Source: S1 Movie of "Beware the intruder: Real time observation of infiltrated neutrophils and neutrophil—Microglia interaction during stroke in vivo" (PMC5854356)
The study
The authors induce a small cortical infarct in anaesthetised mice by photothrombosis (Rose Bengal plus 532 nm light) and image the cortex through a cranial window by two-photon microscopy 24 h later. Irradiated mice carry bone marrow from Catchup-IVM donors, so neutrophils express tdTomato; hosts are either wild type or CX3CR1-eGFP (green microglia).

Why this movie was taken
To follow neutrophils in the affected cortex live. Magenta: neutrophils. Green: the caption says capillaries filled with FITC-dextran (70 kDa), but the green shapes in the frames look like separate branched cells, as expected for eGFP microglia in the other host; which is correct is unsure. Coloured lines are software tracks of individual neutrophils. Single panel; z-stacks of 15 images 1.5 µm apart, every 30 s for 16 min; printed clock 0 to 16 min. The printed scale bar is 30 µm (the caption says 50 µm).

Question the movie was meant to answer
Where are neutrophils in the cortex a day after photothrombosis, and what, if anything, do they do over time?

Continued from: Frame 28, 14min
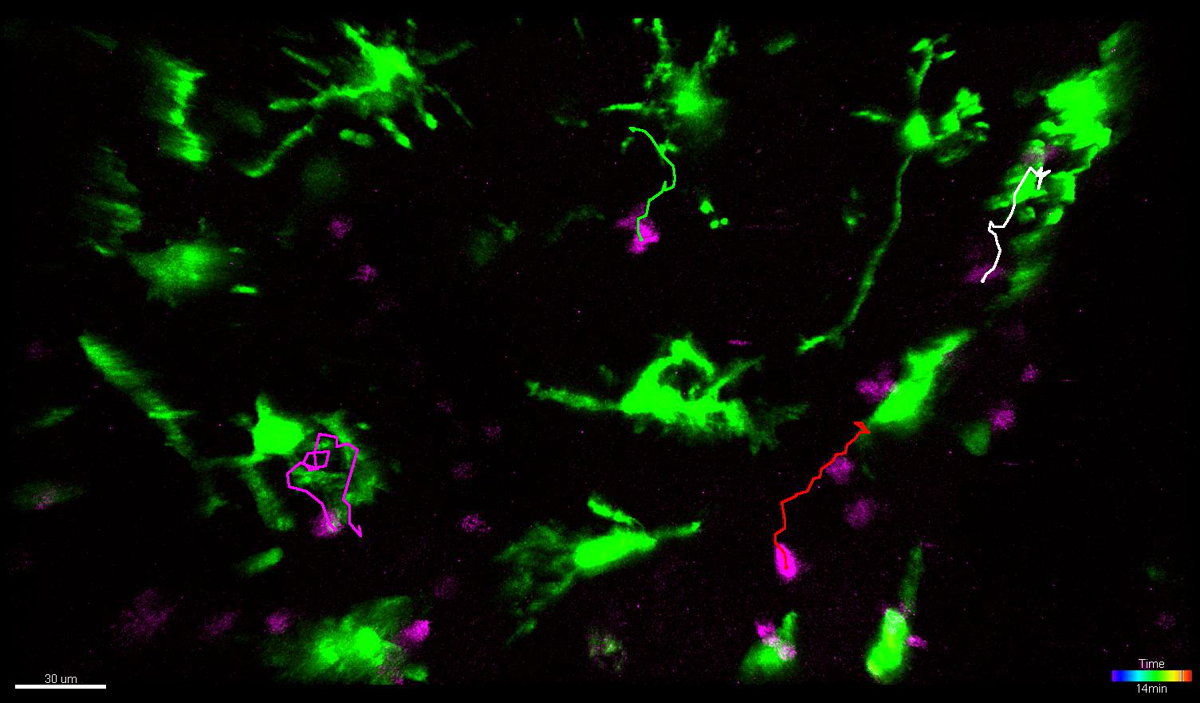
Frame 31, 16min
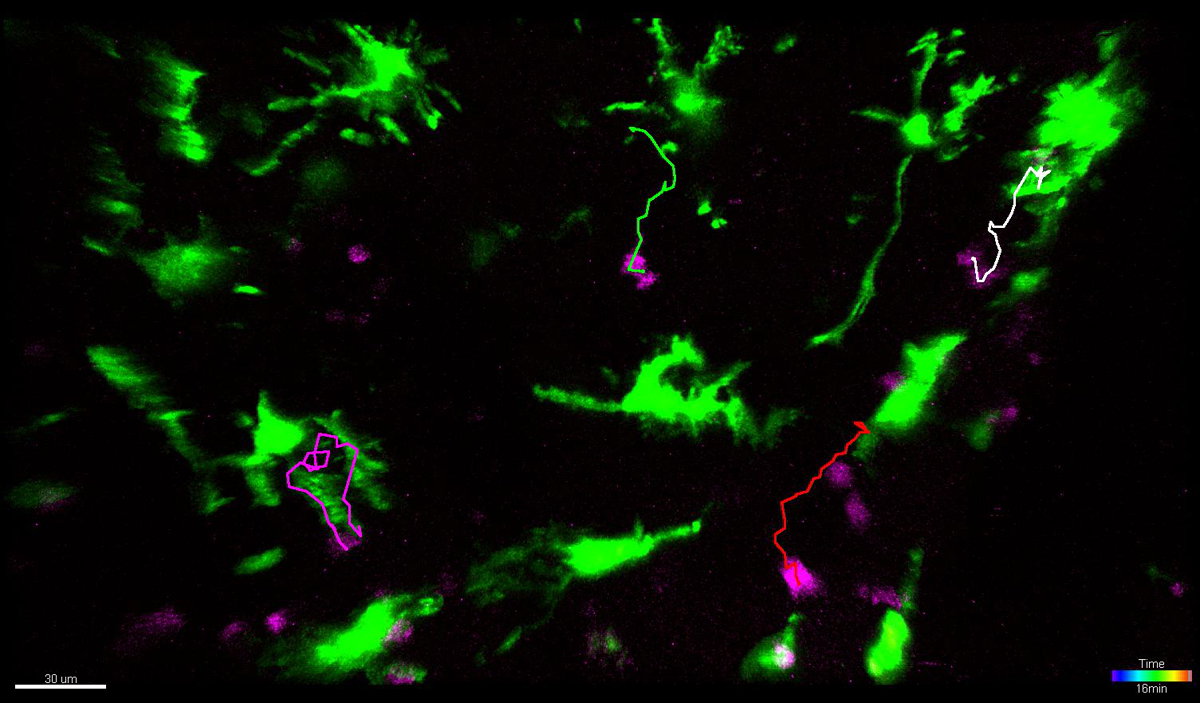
A microglial process keeps pace with a neutrophil to the end of the movie. The left-hand neutrophil crawls about 10 µm farther as the net breaks into narrower arms; the middle arm ends with its tip against the neutrophil, while an arm without one draws back. This fits sampling or following, though a shared surface could guide both, and the neutrophil's dimming may mean it is leaving the imaged depth. If the track kept one cell through the period when it was barely detectable, the neutrophil has circled back to within about 6 µm of its start, harder to reconcile with one straight capillary and more suggestive of crawling in tissue.

The upper central neutrophil crawls about 12 µm and the departing one about 7 µm, toward the lower-right cell. There a single rounded tdTomato body, about 9 µm wide, now lies almost wholly within the microglial outline. This is the strongest uptake candidate, but the cell's own outline has been shrinking, so depth may be changing and engulfment is unproven. The lower-left cell arches a broad, looped arm over a neutrophil at its flank, and about half of that neutrophil overlaps it by the end. The upper-right track turns back about 8 µm, but only by stepping to a second tdTomato-positive body while the first stays put; no reversal is shown.

The central ring opens empty, so it was not a completed engulfment. The lower central cell curls and withdraws its upper arm within a minute. Brief appearances elsewhere still suggest passage in blood; the movie leaves neutrophil location and capture unresolved.

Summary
In this injured cortex, neutrophils crawl among microglia that constantly rebuild their processes. The remodelling identifies the branched cells as living cells rather than dextran-filled capillaries; a companion movie of the same cells names them CX3CR1-eGFP microglia, and another shows dextran-filled capillaries as thin tubes. Most neutrophils that could be followed only jittered at first (0-1 min). By 3 min two had moved 16-20 µm, and microglia had thrown out broad sheets. Between 5 and 9 min neutrophils left sites of apparent microglial contact, and one trailed a tail before pulling free, while another entered a pocket between microglial arms on the left and faded. By 9-11 min other neutrophils occupied two vacated sites. The right-hand departing neutrophil ended about 55 µm from its start. From 13 min a neutrophil emerged from the left-hand pocket, and that microglia extended processes alongside it until 16 min. Other microglia built rings and veils with no visible neutrophil, and the central ring opened empty. Probably, neutrophils pause at adhesive sites and then migrate, while microglia sample their surroundings, sometimes following a neutrophil and often without contact.

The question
The movie answers this partly. Neutrophils are present at 24 h (0 min), between microglia and apparently touching them. Many crawl at several to about 10 µm/min, with pauses and turns (3, 9 and 13 min), so they are neither uniformly arrested nor carried by flow. Whether they are in vessels or tissue is not resolved, because no vessel is identifiable. The looping track favours tissue if it kept one cell through a gap in its signal, shared routes fit either, and single-frame appearances suggest blood flow. In other stroke models, neutrophils were reported mainly inside or around vessels (PMC3578720), or first around vessels and later in tissue (PMC6513908). Several apparent captures came apart; at 16 min one rounded body lies almost wholly within the lower-right microglia's outline and another partly overlaps the lower-left cell, both unproven uptake. The frames cannot show damage or benefit to the cortex.

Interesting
1. Microglia form and dismantle sheets, rings and veils within minutes, even without visible neutrophils (3, 9, 16 min). This could be injury-primed exploration. The remodelling is clear, its cause is not; laser injury could contribute. Test with lower laser power, uninjured cortex and P2Y12 blockade.

2. Neutrophils succeed one another beside the stout right-hand microglia, and another moves onto the departed cell's path (9-16 min). This could be a vessel, a perivascular space or a chemokine-marked route. Confidence is moderate, as cell numbers are small. Test with a third-colour plasma dye and basement-membrane labelling, comparing track overlap with randomised tracks.

3. The left-hand microglia more than doubles the area of its processes near a neutrophil as that cell emerges, and one process front advances about 18 µm beside it (13-16 min). This could be surveillance before uptake, which other work reports at infarct margins (PMC6513908), or a shared surface. Confidence is moderate that they move together and low for cause: it is one event, projected through depth, and other arms grew too. Test with single-plane 3D rendering, comparison with arms far from neutrophils, and a pH-sensitive neutrophil label to detect engulfment.

